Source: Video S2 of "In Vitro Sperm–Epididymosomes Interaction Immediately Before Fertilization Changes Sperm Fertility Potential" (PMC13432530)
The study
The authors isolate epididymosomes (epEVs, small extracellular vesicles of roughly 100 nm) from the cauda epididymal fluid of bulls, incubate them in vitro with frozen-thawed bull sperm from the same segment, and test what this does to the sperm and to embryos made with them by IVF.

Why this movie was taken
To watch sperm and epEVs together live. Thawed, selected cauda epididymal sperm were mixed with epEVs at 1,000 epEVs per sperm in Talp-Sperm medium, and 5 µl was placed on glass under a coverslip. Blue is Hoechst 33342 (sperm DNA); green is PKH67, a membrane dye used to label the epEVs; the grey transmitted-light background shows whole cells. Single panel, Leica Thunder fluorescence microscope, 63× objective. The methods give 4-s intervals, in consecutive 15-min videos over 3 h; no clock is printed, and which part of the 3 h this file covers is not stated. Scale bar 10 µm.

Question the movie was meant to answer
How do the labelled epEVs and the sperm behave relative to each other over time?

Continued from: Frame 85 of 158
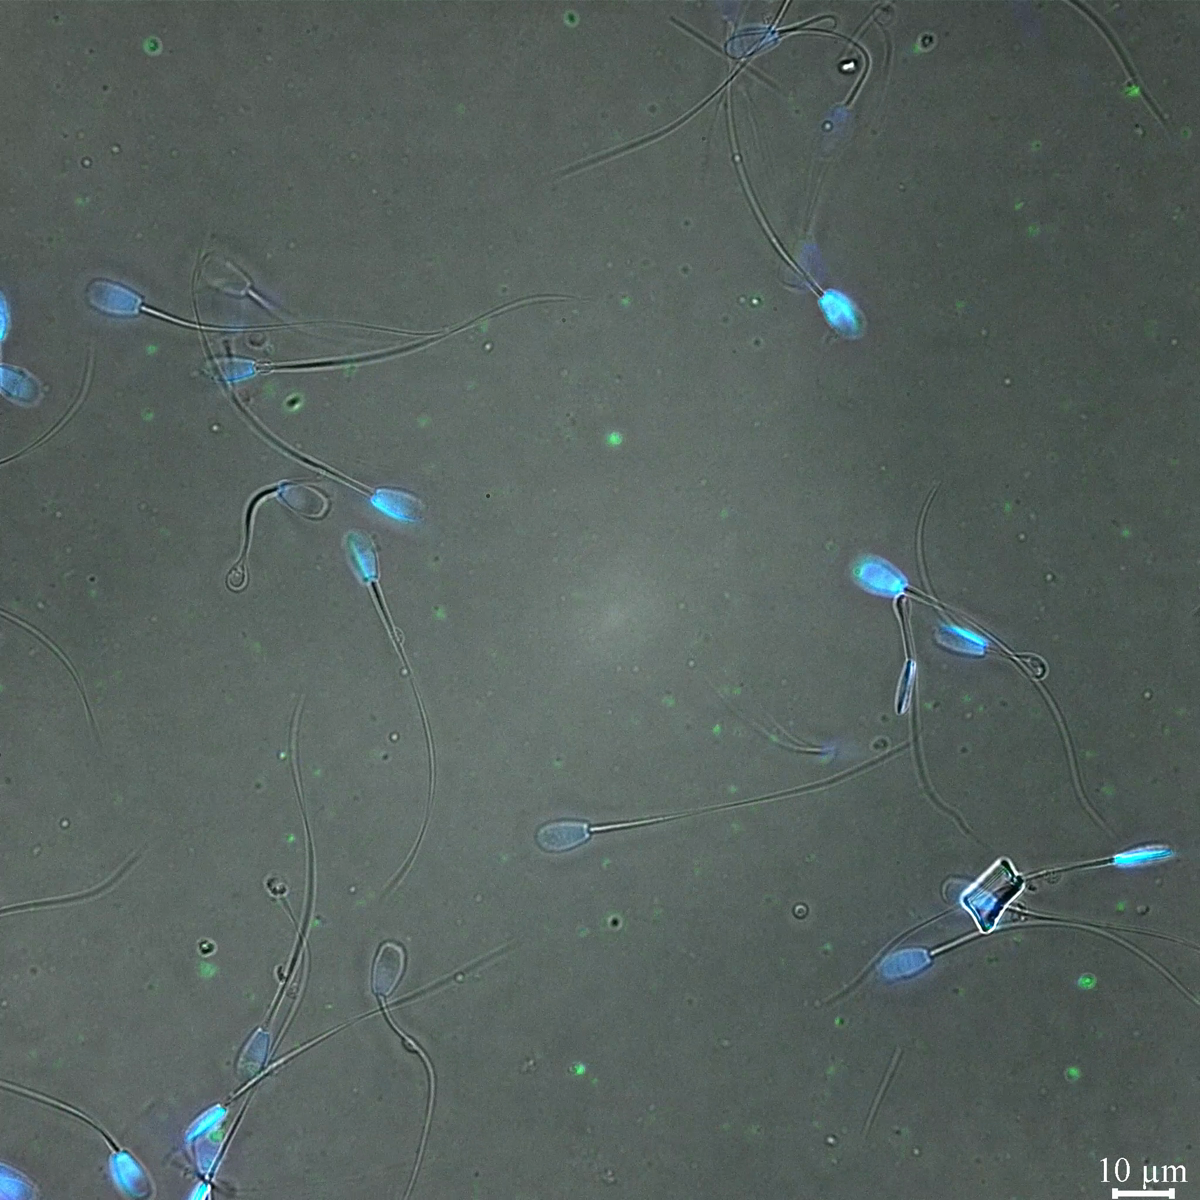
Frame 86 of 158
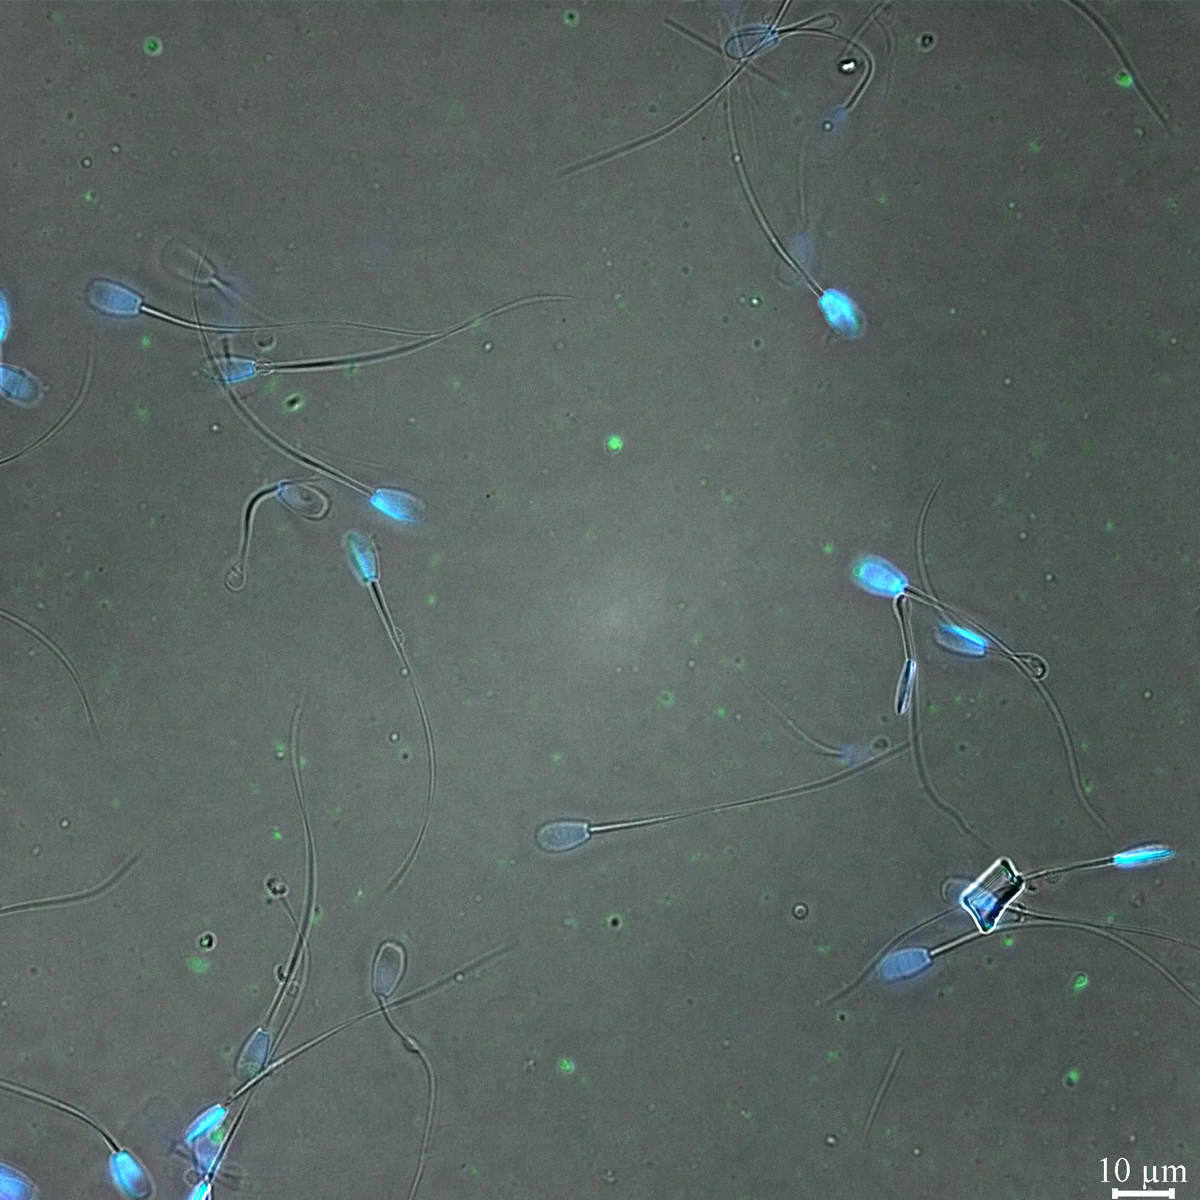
Over this single interval, propulsion still separates a few live sperm from the passively carried epEV clusters. The slow, blurred sperm advances another 3–4 µm toward a neighbour's tail, just under 1 µm/s by the nominal interval. Its PKH67 spot is faint now, but a weak signal remains on the same side of the neck, so loss of focus is a likelier explanation than detachment. One dim step adds little to the case for binding on its own.

The upper-left swimmer moves its head about 6–7 µm, slower than the 3 µm/s I gave earlier, perhaps because of a weaker stroke or uneven frame timing. Its DNA again trails its head outline, as sequential recording predicts. The upper-right sperm rebends its flagellum with little progress.

Free clusters drift only about 1–2 µm. One that overlapped the upper-right flagellum now borders it, too small a move to show attachment or release. The lower-left spot and the PKH67-channel signal on the centre-right head persist.

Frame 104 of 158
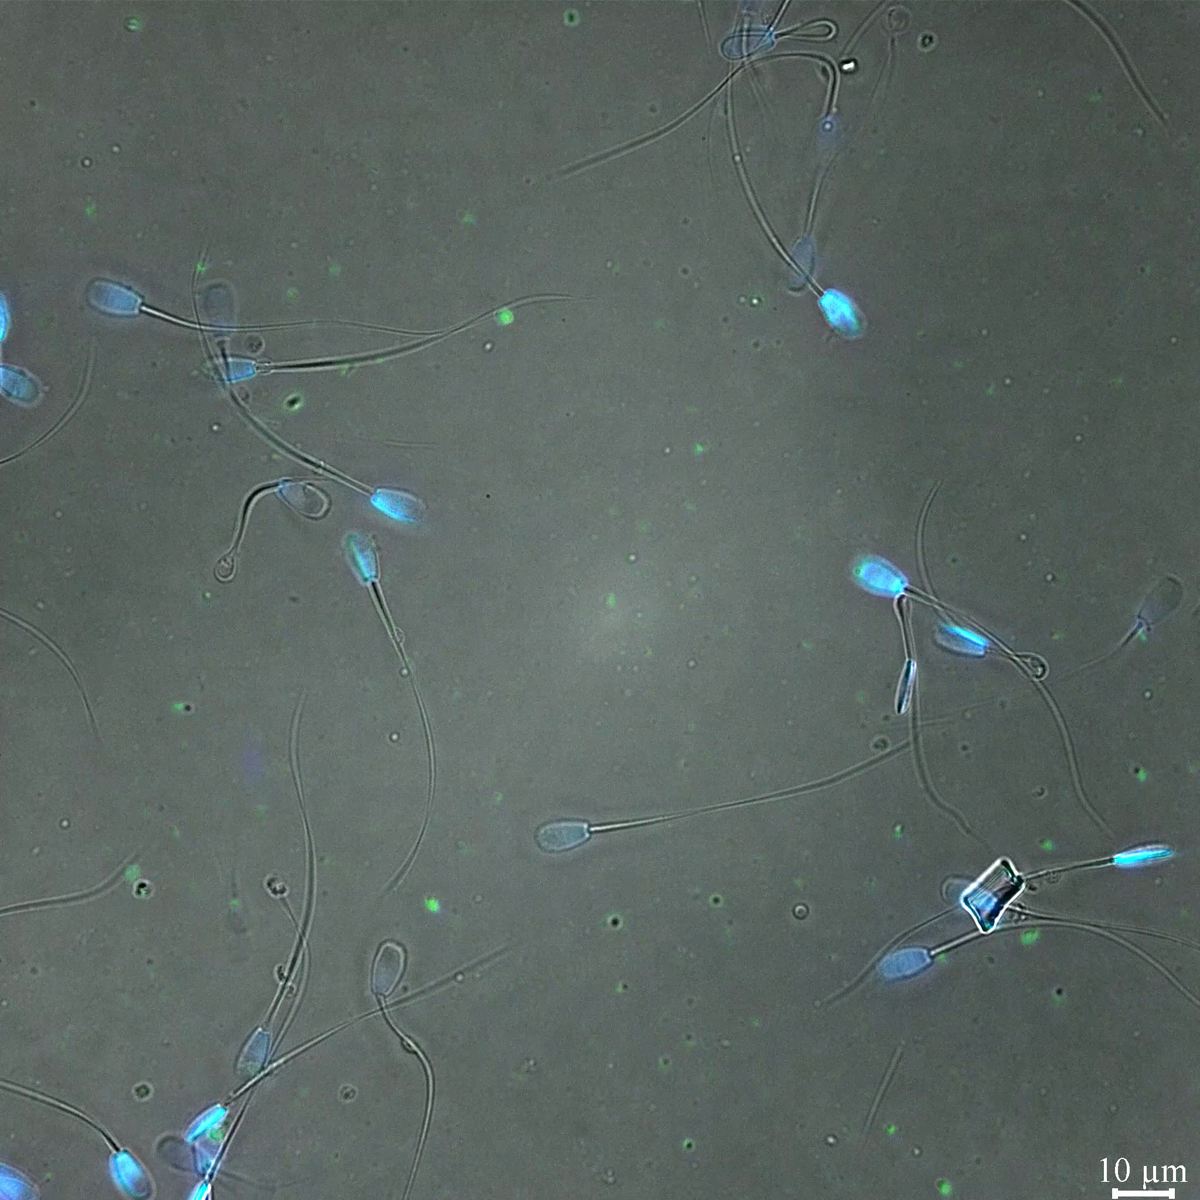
The slow sperm still carries its PKH67 spot as it propels itself around the right-hand group, which strengthens the case for a bound epEV cluster. It curves away from the centre over about 56 µm in 72 s, roughly 0.8 µm/s by the nominal interval, passing the right-hand flagella without shifting them. The spot is faint at first, then becomes distinct as the head sharpens, and it stays on the same side of the neck while the cell turns. Steps are now only 2–4 µm, so recording the channels in sequence cannot explain its position. Binding by the neck or midpiece is therefore likely, although dye held in residual cytoplasm there would look similar. The weak DNA signal lies behind the head centre, by a little more than a typical step, so head tilt or focus may add to the channel offset.

Flow still delivers clusters to immobile sperm. The bright one drifts 27 µm and now overlaps a centre-left flagellum. Another moves only about 11 µm, slowing beside the lower-right flagella, where sheltered fluid or weak contact could hold it back; earlier pauses there and elsewhere ended in release. The lower-left spot and the weak signals on the centre-left and centre-right heads persist.

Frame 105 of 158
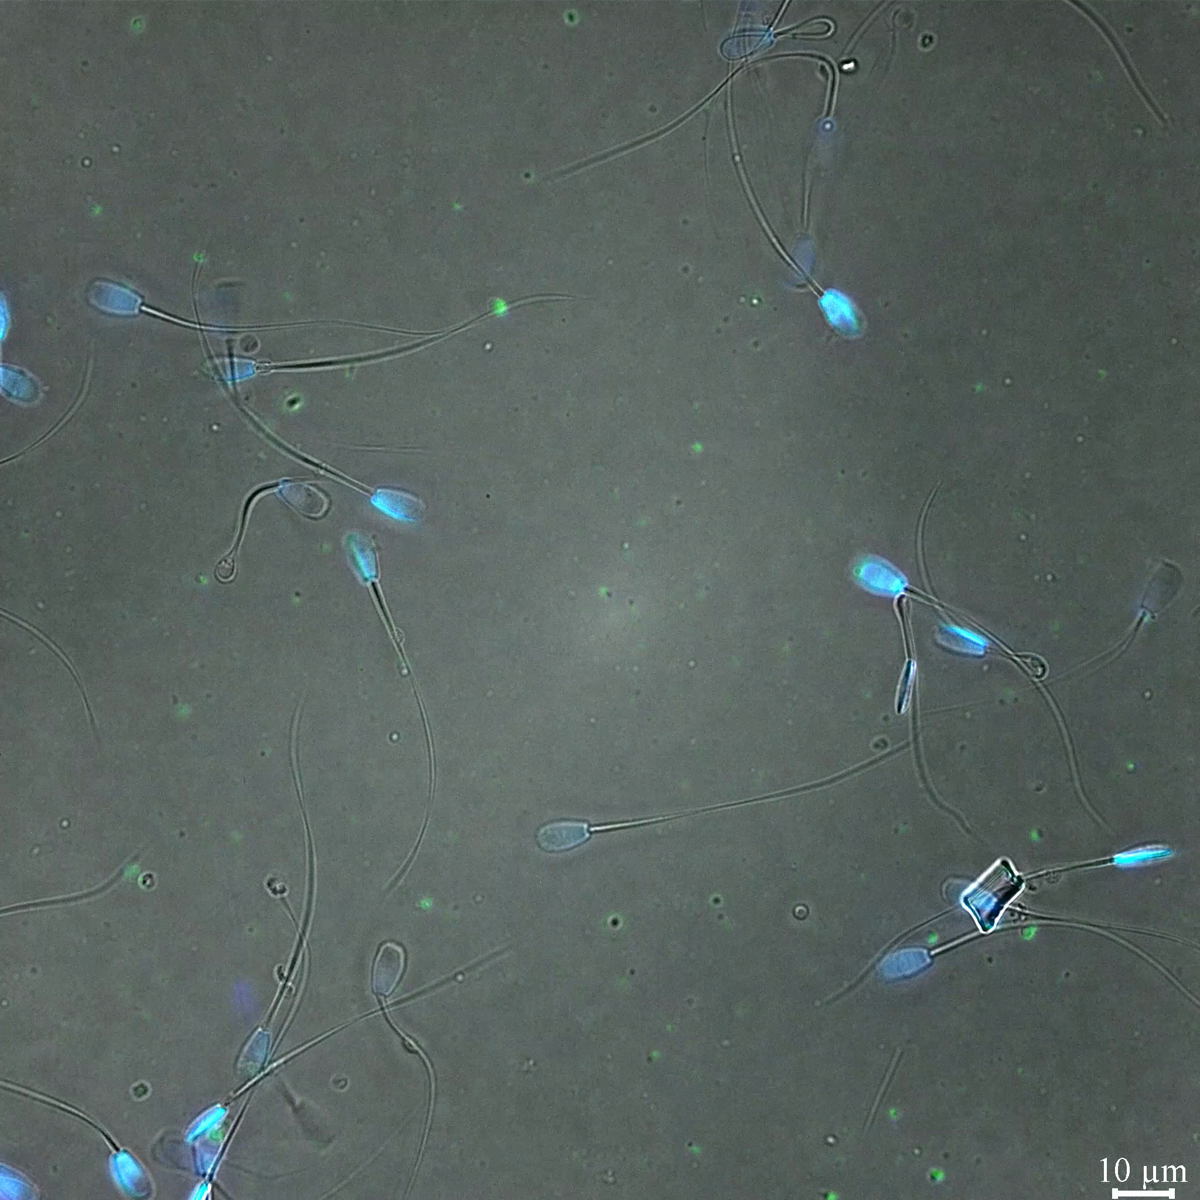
A sperm with a much stronger stroke than the earlier swimmers is passing the lower-left cells. Its blurred DNA signal and its head outline both advance about 40 µm, roughly 10 µm/s by the nominal interval, against 3–4 µm/s for the earlier carrier. Free clusters drift only about 1–2 µm and the right-hand sperm moves about 2 µm, so a long gap between frames is unlikely. Its outline lies about 23 µm ahead of its DNA in both frames, and the four positions form one smooth curve, as expected for a single fast cell recorded channel by channel. Some sperm have therefore kept considerably more motility after thawing.

A faint PKH67 spot overlaps this sperm's outline in the earlier frame, but none is clear on it now. With such large channel offsets, a free cluster could explain that overlap, so it is not evidence of binding. The bright cluster still overlaps the centre-left flagellum after shifting about 2 µm, too little to tell capture from passage. The lower-left spot persists.

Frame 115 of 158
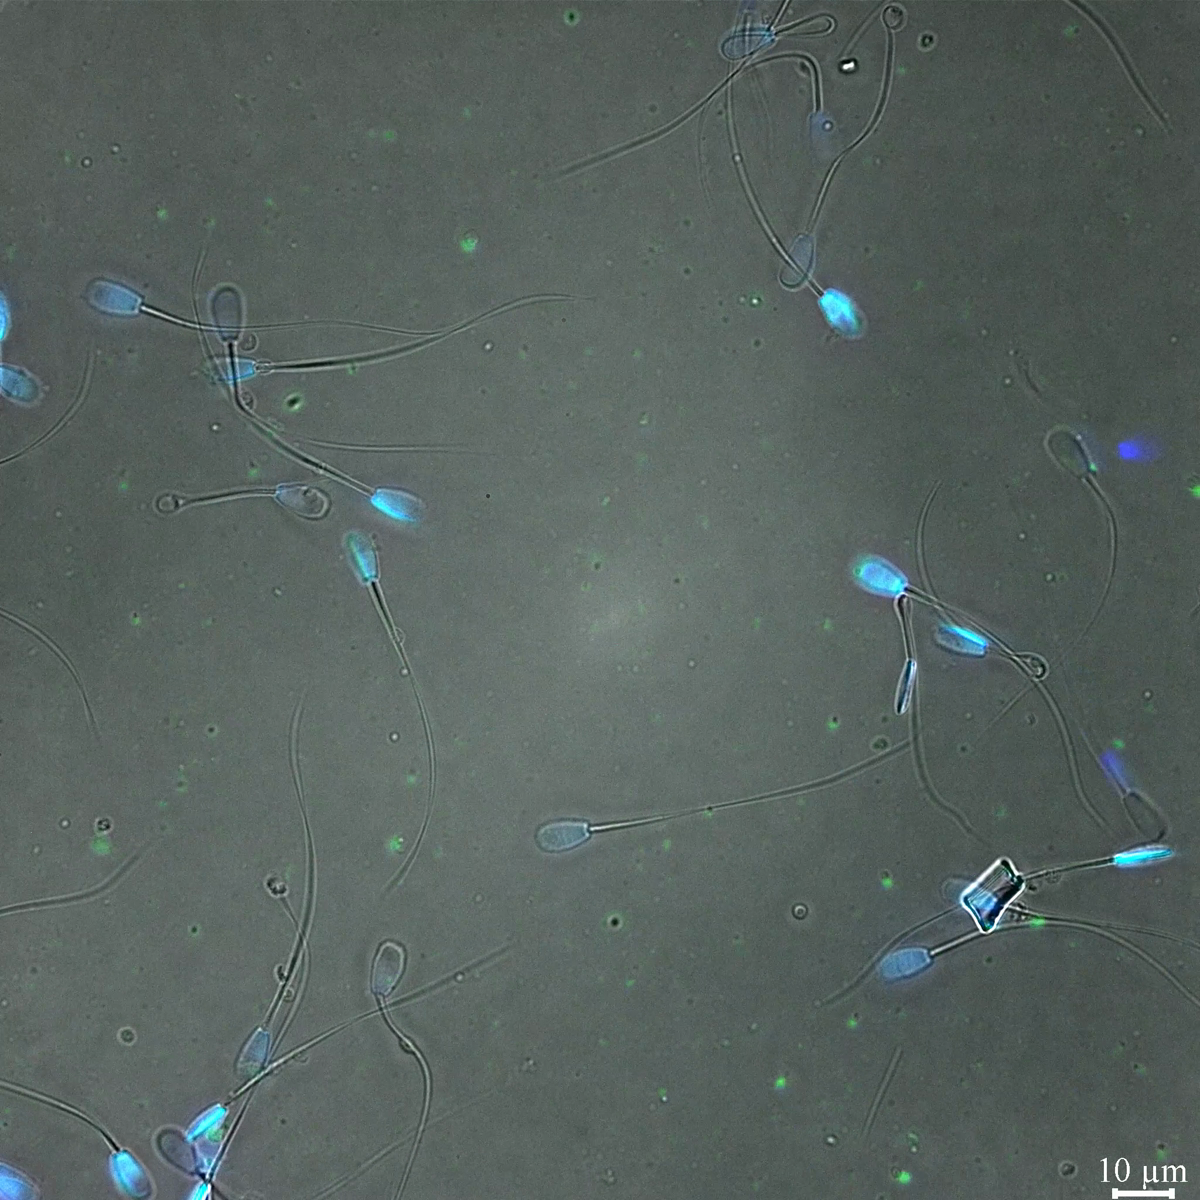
The slow right-hand sperm keeps its PKH67 spot even when another sperm swims into it, which strengthens the case for firm attachment. For about 32 s its head creeps forward some 21 µm, near 0.7 µm/s by the nominal interval, with the spot on the same side of the neck throughout. Then a strongly Hoechst-stained sperm swims across its head. Within 8 s the neck shifts about 12 µm, in the direction that cell is travelling, and the head turns, so a collision is the likeliest cause. The bright DNA signal now beside it belongs to the crossing sperm, and the spot is still at the slow cell's neck afterwards. At these small steps, channel offset cannot account for its place.

A different sperm swims down the right side along a smooth curve, about 65 µm at 2–2.5 µm/s nominally, without clear label. The sperm with the coiled tail end at centre-left swings its flagellum outward by over 10 µm within about 8 s while its head stays put. No sperm is visible pushing it, so its motor may still work.

The bright cluster leaves the centre-left flagellum, drifting about 12 µm, so this was passage. The cluster beside the lower-right flagella moves only about 2 µm and now overlaps one, a better candidate for retention, though some spots on bare glass also stay. The lower-left spot persists.

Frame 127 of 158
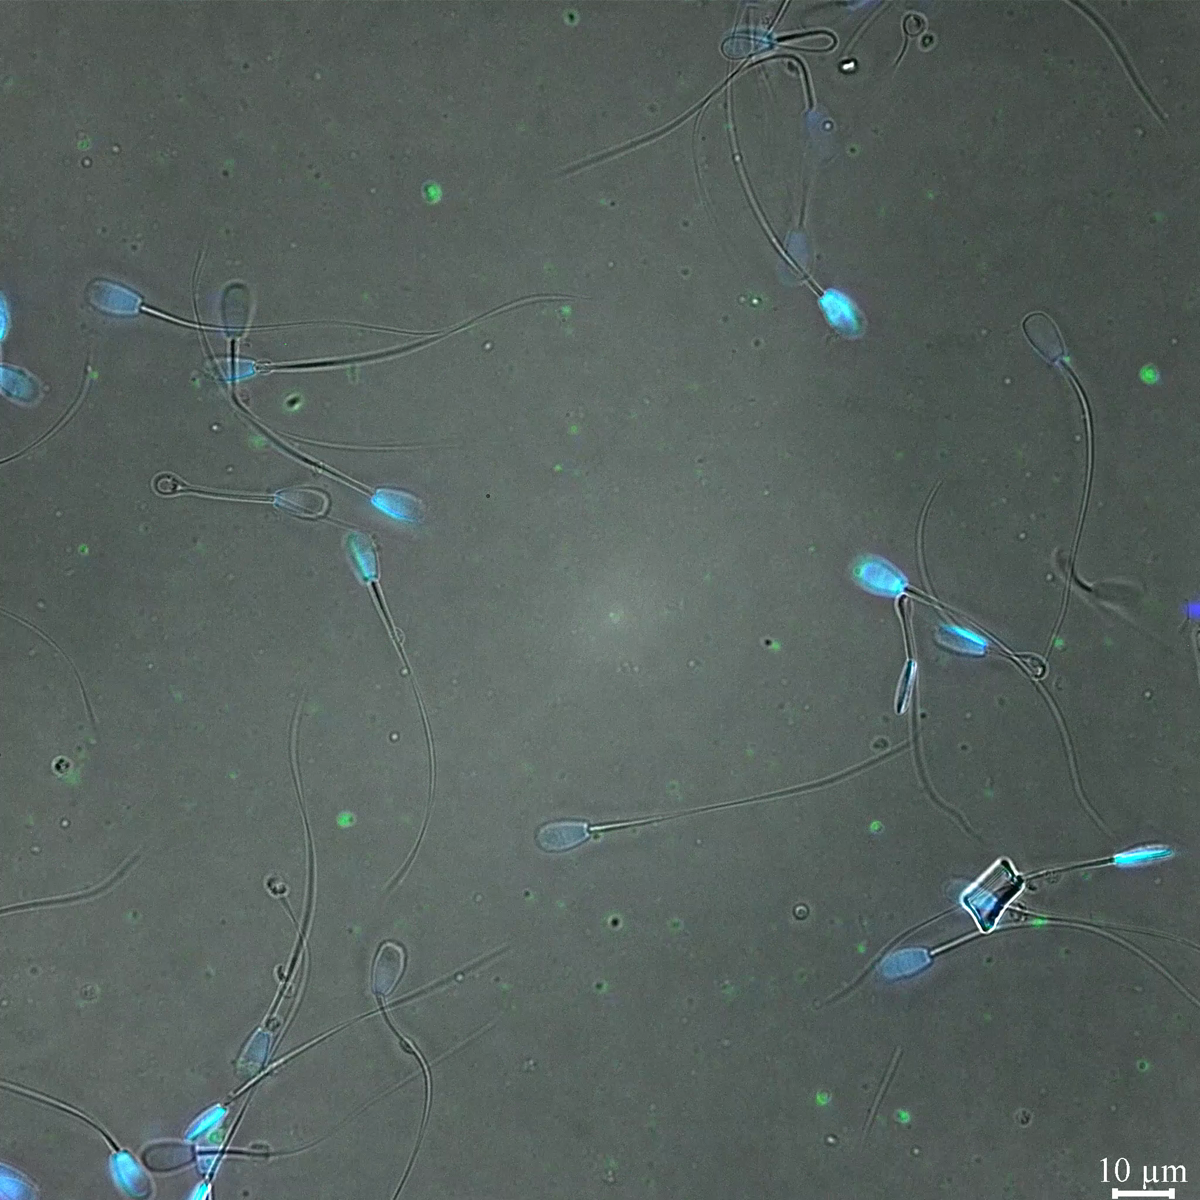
The slow right-hand sperm stops driving itself forward and is then carried mostly by flow. In the first 20 s its flagellum still bends and its head shifts and tips out of focus after the collision; afterwards the flagellum holds nearly the same curve. Its neck moves about 18 µm in 48 s, while a free PKH67 cluster a few head-lengths away moves about 20 µm along a nearly parallel path. Shared motion is therefore weaker evidence for binding from here on. The PKH67 spot is plain at the neck for about 16 s, dims while the head tips and settles, then returns on the same side of the neck by the end. A cluster that stayed attached explains this best, since a dimmed spot that returns to the same site was probably only out of focus.

Other sperm still beat. One in the lower-left group rocks its head back and forth in place, and blurred swimmers cross the right side.

The cluster on the lower-right flagella stays put while free ones drift 9–20 µm, strengthening the case for retention there. The lower-left spot also persists beside the rocking cell.

